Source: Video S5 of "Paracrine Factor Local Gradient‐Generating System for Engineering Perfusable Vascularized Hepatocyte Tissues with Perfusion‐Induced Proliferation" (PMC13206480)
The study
The authors build 3D liver tissue in a three-channel microfluidic device. Human endothelial cells (HUVECs) are first grown from one side channel along a central fibrin-collagen gel, with a fibroblast-loaded gelatin cryogel in a reservoir on the opposite side as a source of secreted factors. Rat primary hepatocytes mixed with HUVECs (9:1 is the ratio chosen for these experiments) are then seeded in the other side channel.

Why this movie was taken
It is a tracer test on day 5 after hepatocyte seeding. The sample was fixed and stained beforehand, so the cells are not alive. PBS with 70 kDa FITC-dextran is introduced at the inlet of the HUVEC channel during confocal time-lapse imaging. Red: CD31 (endothelial cells, microvessels). Green has two sources: F-actin (Alexa Fluor 488-phalloidin) and FITC-dextran. Single panel; the frames carry no labels, clock or scale bar, and frame interval is not stated.

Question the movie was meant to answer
Where does the dextran go over time in the gel, microvessels and hepatocyte tissue, and how does its signal compare between regions?

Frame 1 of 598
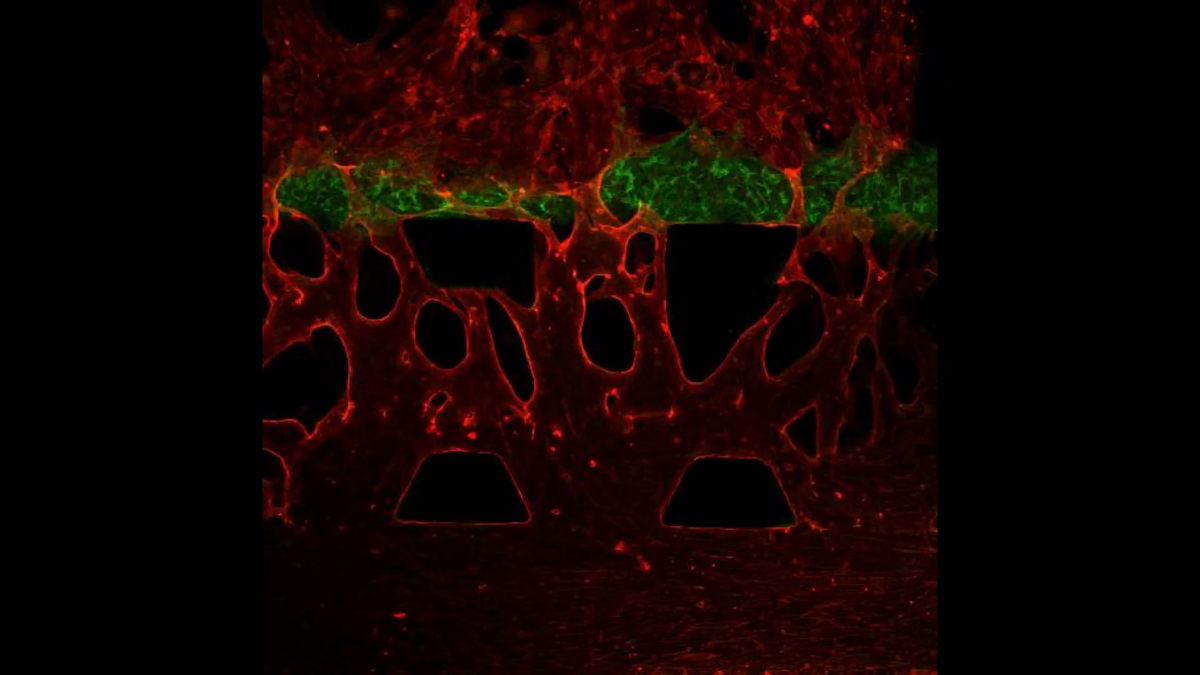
This is an engineered liver tissue in which endothelial cells form open microvessels meant to carry fluid from the HUVEC channel, through the fibrin-collagen gel, to hepatocytes on the far side. CD31 outlines an interconnected endothelial network. I read the broad, faintly stained paths, which run between the device posts and are continuous with both side channels, as vessel interiors with their walls seen face-on. The dark, rounded, CD31-edged islands are then probably residual gel; the straight-sided dark shapes are posts. Dextran should test this reading.

The hepatocytes form compact clusters along the far edge of the gel, with endothelial cells wrapping and separating them. Their branching F-actin probably marks cell borders and bile canaliculi-like seams, where hepatocyte actin is normally densest, though no canalicular marker is shown. The streaked, sparsely stained zone beyond the opposite posts is probably the HUVEC channel.

Dextran of 70 kDa, close to albumin in size, will report which lumens are open and how readily their walls let macromolecules through. Because the cells are fixed, only flow and diffusion can move it; active uptake and transcytosis are excluded, and fixation may have altered the barrier. No tracer is evident yet: vessels, islands and channels lack its signal, so the present green-channel signal is essentially F-actin, the baseline for the hepatocyte region.

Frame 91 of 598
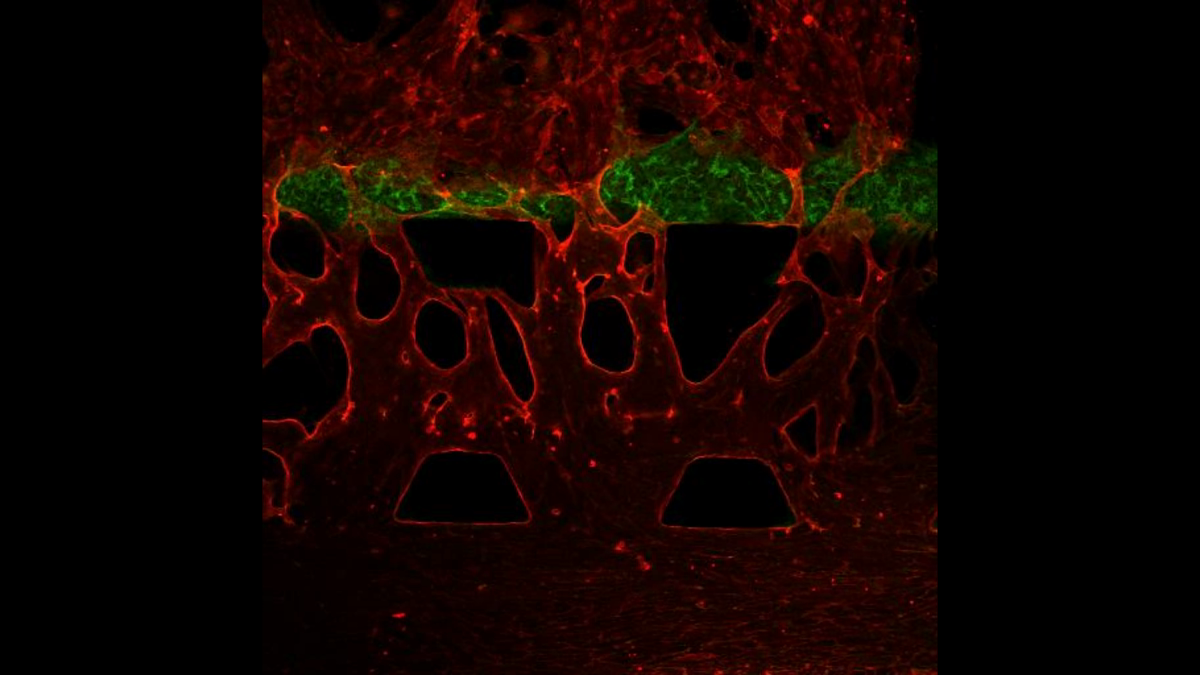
The tissue is still in its pre-tracer state. No dextran signal has appeared in the HUVEC channel, the vessel interiors or the gel islands, and the F-actin pattern in the hepatocyte clusters is unchanged. The tracer has probably not yet reached this part of the device at a detectable concentration, so this wait says nothing about whether the vessels are open or their walls tight. The CD31 outlines also hold their shape and position, as expected for fixed tissue, and the steady F-actin signal gives a stable baseline against which a later rise over the hepatocytes can be read as dextran.

One refinement to the earlier reading: the two large dark shapes beneath the hepatocytes are probably posts with residual gel attached, since one tapers to a rounded, CD31-lined tip unlike the trapezoidal posts opposite. Dextran could enter that gel but not the solid post, so its arrival should separate the two.

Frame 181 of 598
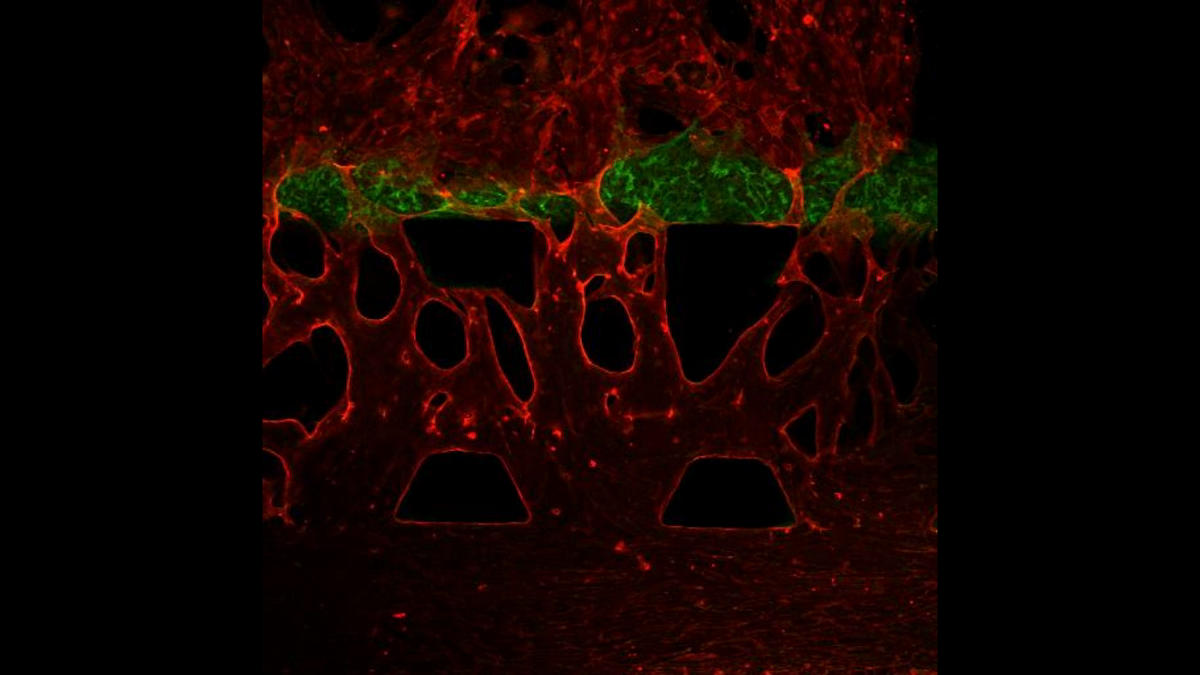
The tissue is still waiting for tracer: neither the HUVEC channel, the vessel interiors nor the gel islands have gained any dextran signal, and the hepatocyte clusters show the same F-actin pattern at about the same strength. Because the HUVEC channel, the tracer's entry route, is itself still empty of signal, the dark vessels cannot be read as blocked or the dark islands as protected by a tight endothelium. The limiting step is probably delivery from the inlet, upstream of the tissue, although dextran too dilute to detect at this gain cannot be excluded.

The CD31-lined walls have also stayed in place, with no island swelling or vessel narrowing, so the fixed network offers the tracer an unchanged set of paths. The long, flat baseline shows little bleaching of the phalloidin signal so far, which makes a later rise over the hepatocytes easier to attribute to dextran.

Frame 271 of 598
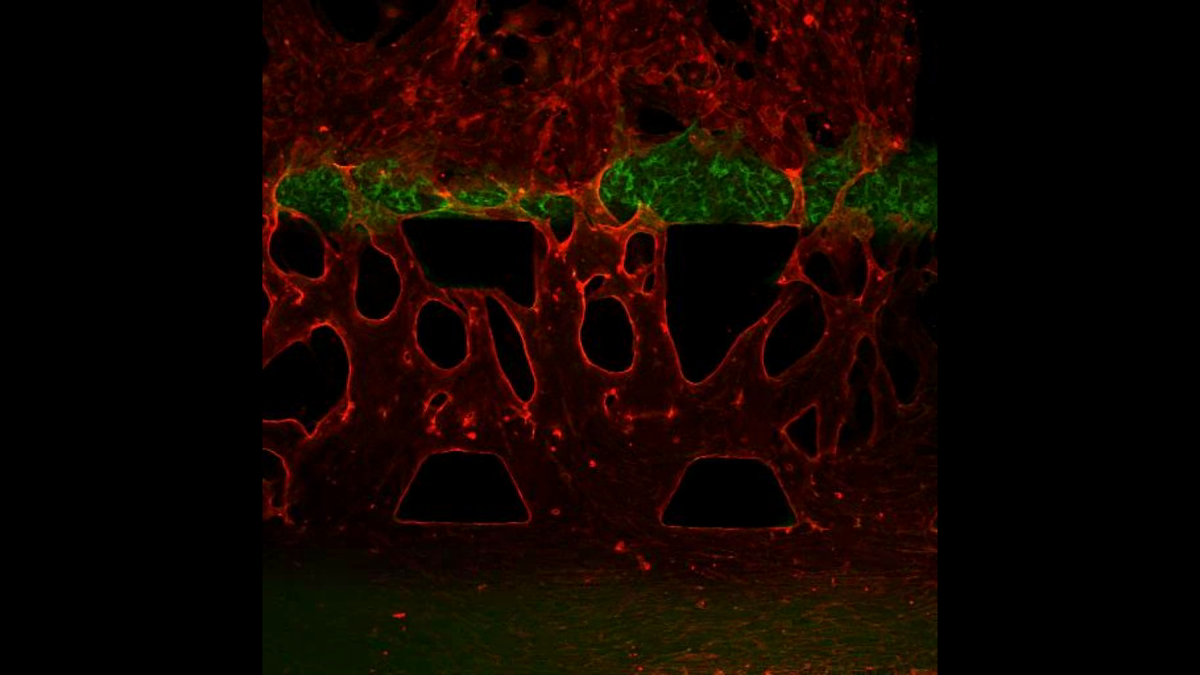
Dextran has now reached the tissue's entry side: a faint signal appears first along the outermost strip of the zone beyond the trapezoidal posts, at frame 241, and in the next scan, at 271, it fills the outer part of that zone and fades toward the gel. This supports reading the zone as the HUVEC channel, and the onset after a long flat baseline supports delivery from the inlet as the earlier limit. The movie holds each scan for 30 frames, so the front can be placed only scan by scan.

The tracer has not visibly entered the microvessels. Their mouths between the posts, the paths beyond them and the gel islands remain free of added signal, and F-actin in the hepatocyte clusters is essentially unchanged. The graded edge probably reflects laminar flow, with tracer arriving first in faster fluid away from the channel's side and then spreading toward the gel by slower flow and diffusion. An endothelial barrier need not be involved, since the front fades before reaching the vessel openings. Vessel openness and wall permeability therefore remain untested.

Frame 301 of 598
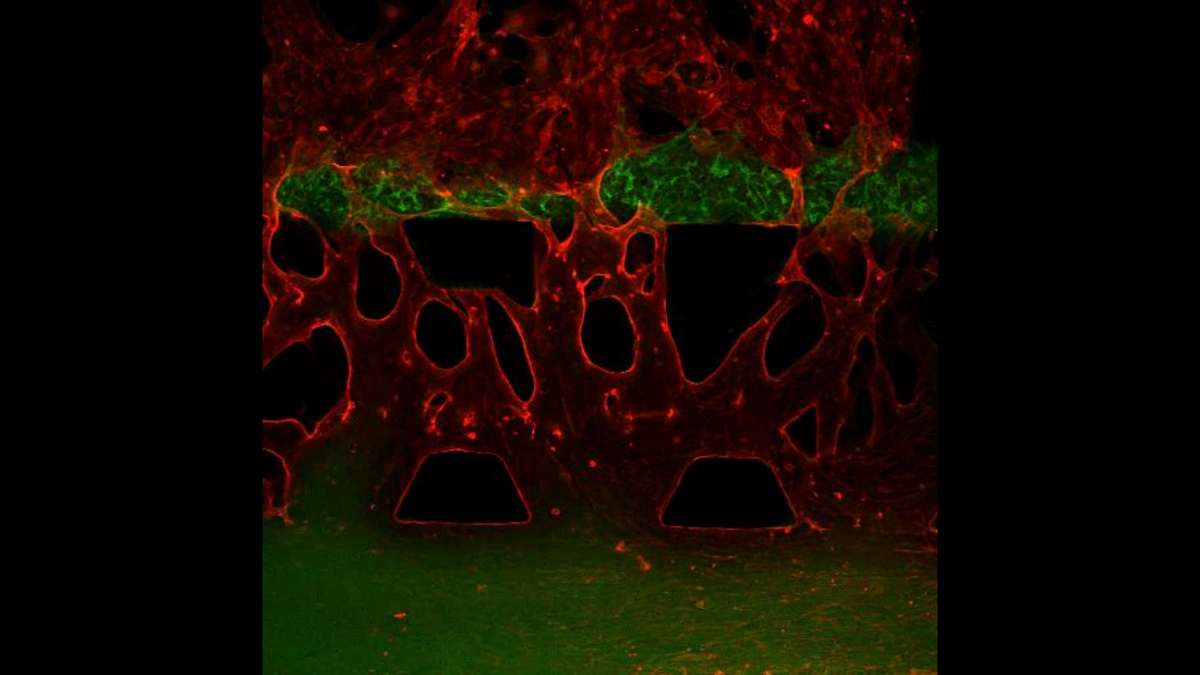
The microvessels are now taking up tracer from the HUVEC channel, the first direct evidence that some of their mouths are open. Within one scan interval the channel signal has about doubled and dextran has pushed as a broad tongue through the opening beside one trapezoidal post, as far as the tip of the large island beyond. The mouth is already at roughly 40% of the channel's gain. A fainter tongue has begun between the two posts, while the third opening shows little. This supports reading the CD31-stained paths as lumens.

The tongue leads in mid-opening and lags along the post, which suggests pressure-driven flow with slow fluid at the walls. The uneven filling probably reflects distance from the inlet or vessel resistance.

The small island bordering the filled mouth stays nearly dark inside its CD31 edge, so its wall may be holding dextran back, but exposure has been brief and gel diffusion is slow. The hepatocyte clusters remain at their F-actin baseline.

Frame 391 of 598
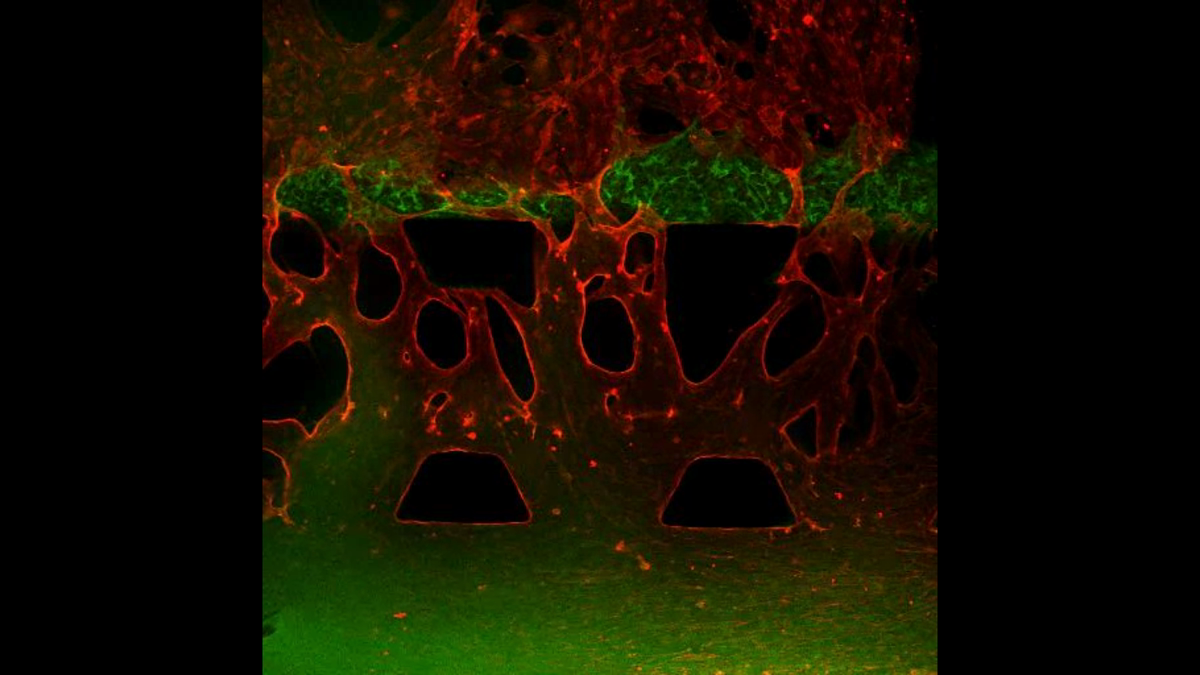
The microvessels now carry dextran across the gel toward the hepatocyte side, so more than one route is perfused, not just open at its mouth. In the first of this interval's three scans, at frame 331, the tracer rounds the large island as a bright stream; by 361 the fainter stream between the posts has climbed past the islands to the base of the clusters. The third opening still lags.

Diffuse signal appears just beyond the hepatocyte clusters on the leading side in that same scan at 331, as an isolated patch, while the vessels and clusters between it and the stream's tip show none. It strengthens and spreads away from the clusters by 391. That tracer therefore probably came by vessels above or below the imaged plane or outside the field. From 361 a weaker signal also appears beyond the gap that the central stream reaches.

The islands stay darker than the adjoining lumens but are not sealed: the small island by the first mouth reaches about half of its lumen's gain, and the large one has a rim of signal on the side facing the stream. The solid posts stay black, so sideways blur does not explain this. The hepatocyte clusters gain no clear signal above F-actin, consistent with bypass or slow entry.

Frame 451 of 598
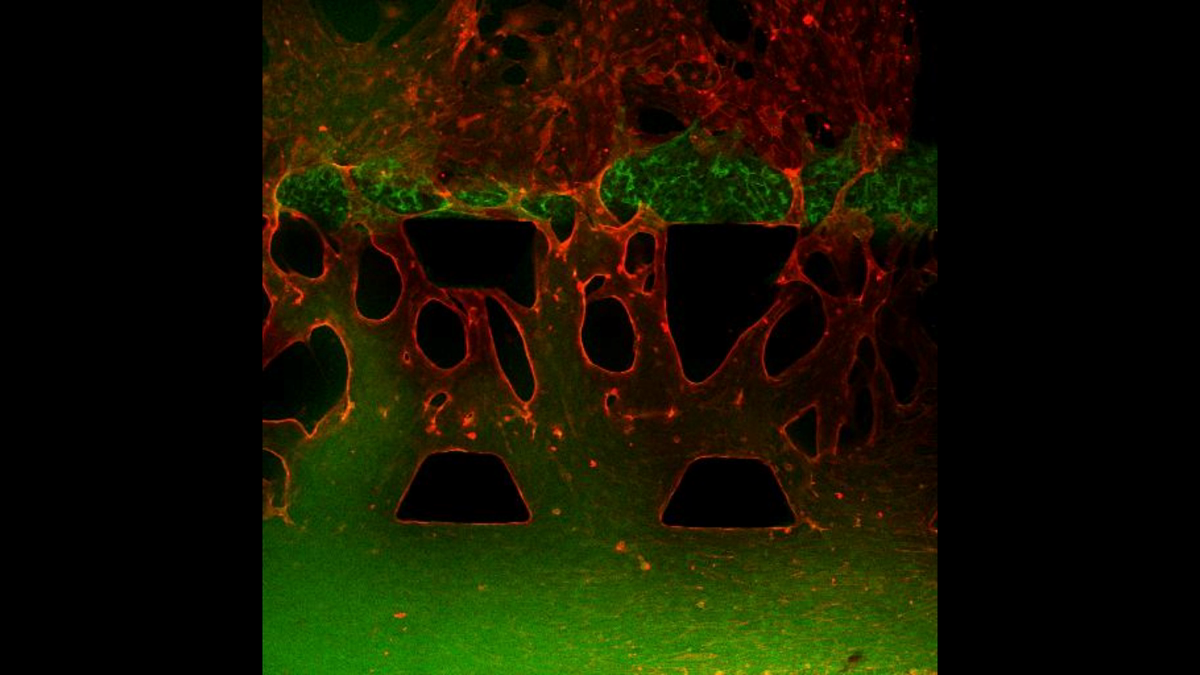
The perfused microvessels are loading with more dextran along routes already open, so the vessel signal is now rising mainly by filling rather than by a new front. Both scans of this interval bring a rise, the second larger, and the HUVEC channel brightens with it, so the vessels are probably following their supply. The stream around the large island stays strongest, the one between the posts strengthens, and the third opening gains but remains lowest, at about a third of the first mouth. Behind the trapezoidal post beside the leading stream, the lumen also fills but stays dimmer than the streams on either side, as expected for a sheltered, slow-flow pocket if pressure-driven flow dominates.

Signal also deepens beyond the hepatocyte clusters on the leading side, which supports continued throughput across the tissue. The gel islands are slowly gaining tracer: the large one is brightest just inside the wall facing the stream and almost dark at its core, and the narrow island reaches about 30% of its lumen's gain. A gradient running inward from the wall fits leakage better than stray lumen light, since the adjacent posts stay black. The hepatocyte clusters on the leading side show a first small gain, 6-8% above F-actin, which could be dextran around rather than within them; those farther along show almost none.

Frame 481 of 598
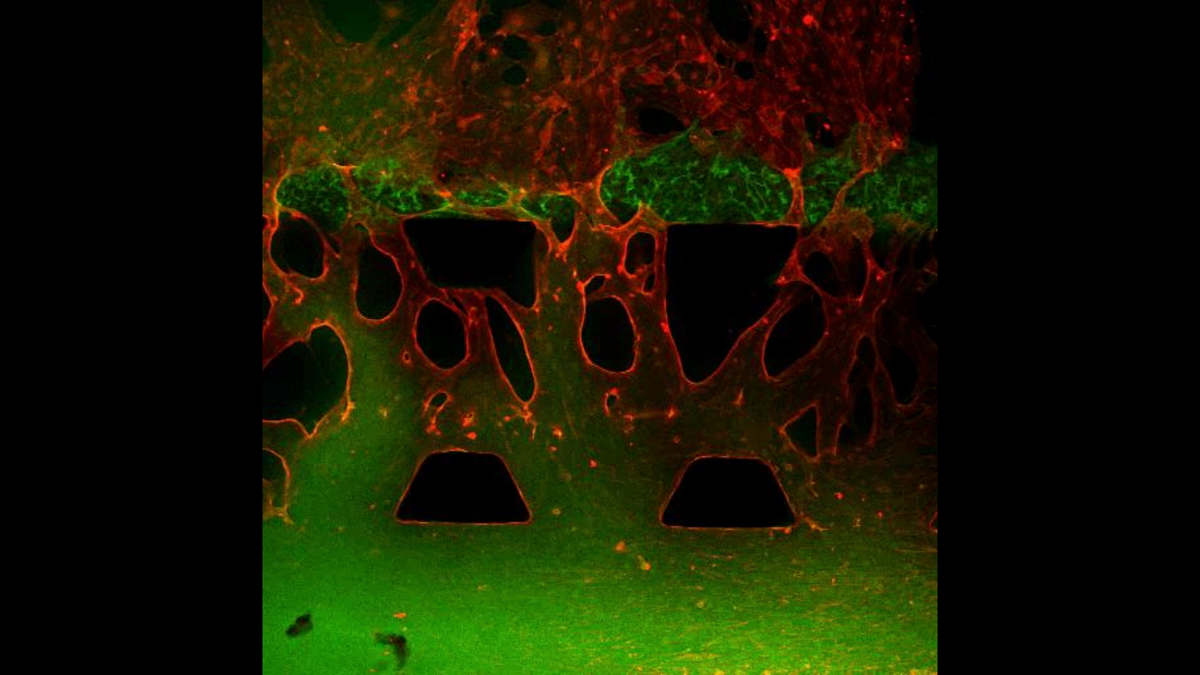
The open microvessels keep loading along the same routes, with no new front. Dextran rises in the HUVEC channel, in the stream around the large island and in the weaker one between the posts, and the third opening gains while remaining lowest. Vessel signal still rises with its supply and stays below it, so these lumens are not yet equilibrated with the channel.

The rise is a single scan step. The dark particle seen in the channel in the previous scan is gone and two others have appeared, which suggests that channel fluid is still moving.

The gel islands also gain, each by a similar fraction to its lumen. The small island holds about half of its lumen's gain, the near edge of the large one and the narrow island about a third, and the large island's core less than a tenth. Lumen filling therefore outpaces passage into gel, but the gel is not fully protected. The hepatocyte clusters on the leading side stand about 7-11% above their F-actin baseline; tracer over or between the cells could produce this.

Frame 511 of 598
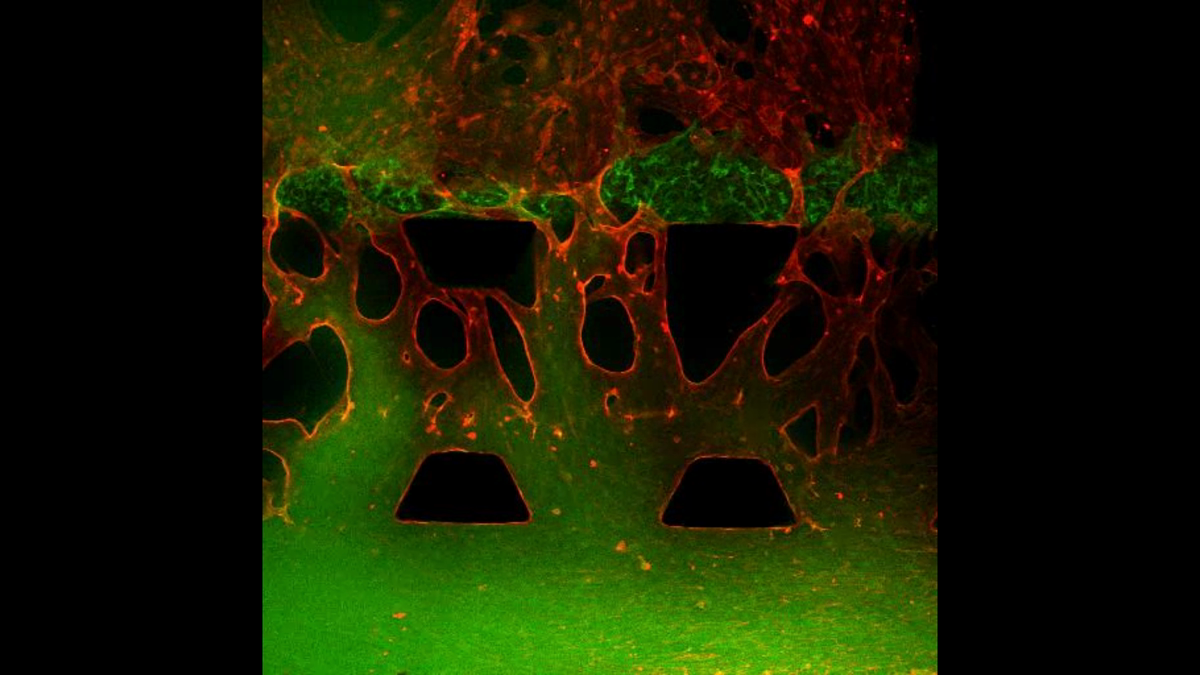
The perfused microvessels gain more dextran along the same routes, and now rise faster in proportion than the HUVEC channel that supplies them. The stream around the large island and the one between the posts each brighten by about a quarter to a third, while the channel rises by only about 6%, so the lumens are catching up with their supply. The third opening and the sheltered pocket behind the post also gain but stay lower. The particles in the channel have almost left the field, which strengthens the case that channel fluid is moving.

The islands keep a clear drop in signal at their CD31 edges even beside the brightest lumen, but tracer continues to enter: the large island grades from about a third of the lumen's gain at its near edge to about a tenth at its core. Fibrin itself is not a tight barrier at this size, since even 250 kDa FITC-dextran, about 11 nm in radius, is released from fibrin gels [PMC7926394]. The drop at the edge therefore probably reflects restriction at the fixed endothelial wall, and the inward gradient slow diffusion through gel. The hepatocyte clusters on the leading side are now about 11-14% above F-actin, far less than the tracer beside them.

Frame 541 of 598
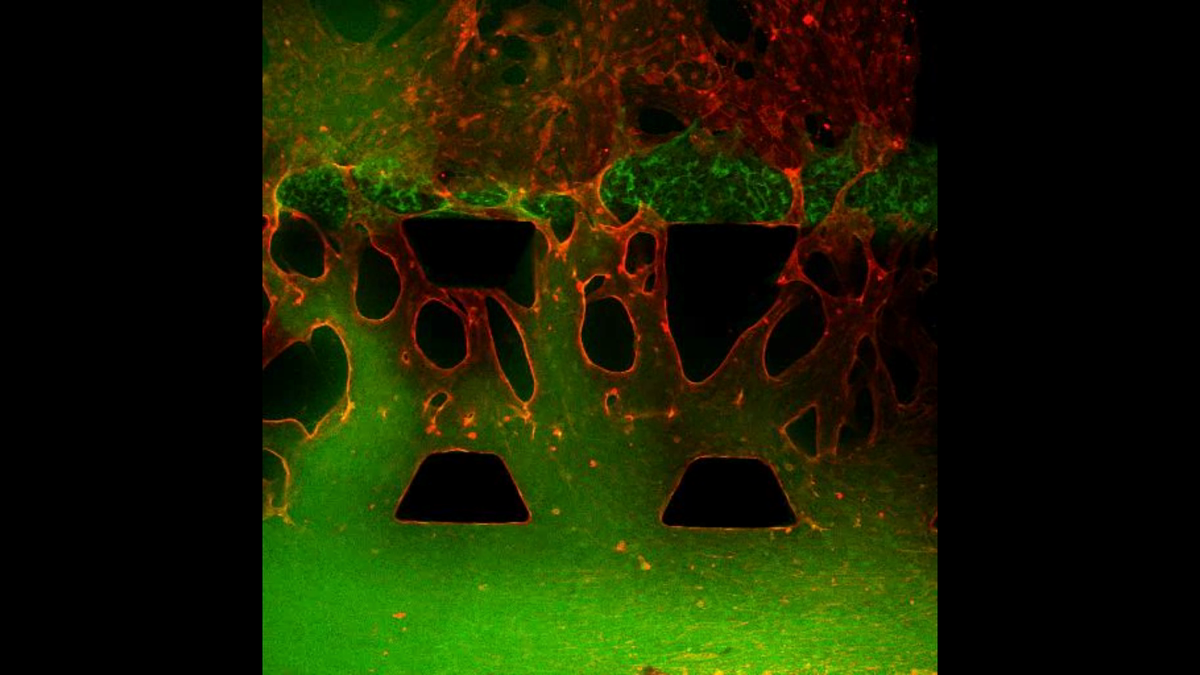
The perfused microvessels are becoming more evenly loaded relative to one another. The stream between the posts brightens past the narrow island to about 60% of the gain in the leading stream, and the third opening also rises but still trails. The sheltered pocket behind the trapezoidal post keeps gaining, as it has in each scan since the streams passed it, and its deeper part remains at a little over half of the central stream's gain. Its dimness therefore reflects slow exchange rather than a blocked lumen, probably by diffusion and weak cross-flow. Signal deepens beyond the hepatocyte clusters on the leading side, consistent with continued throughput.

The islands still drop at the CD31 edge, but they rise faster in proportion than the lumens around them: the narrow island gains about 40% in this one scan. This points to slow leakage across the endothelial wall, since the solid posts gain nothing beside equally bright lumens, although vessels above or below the islands could contribute. The hepatocyte clusters on the leading side now stand about a fifth above F-actin, with cell bodies and actin-rich seams rising alike, so the gain does not mark canaliculi and may come from tracer over or around the cells.

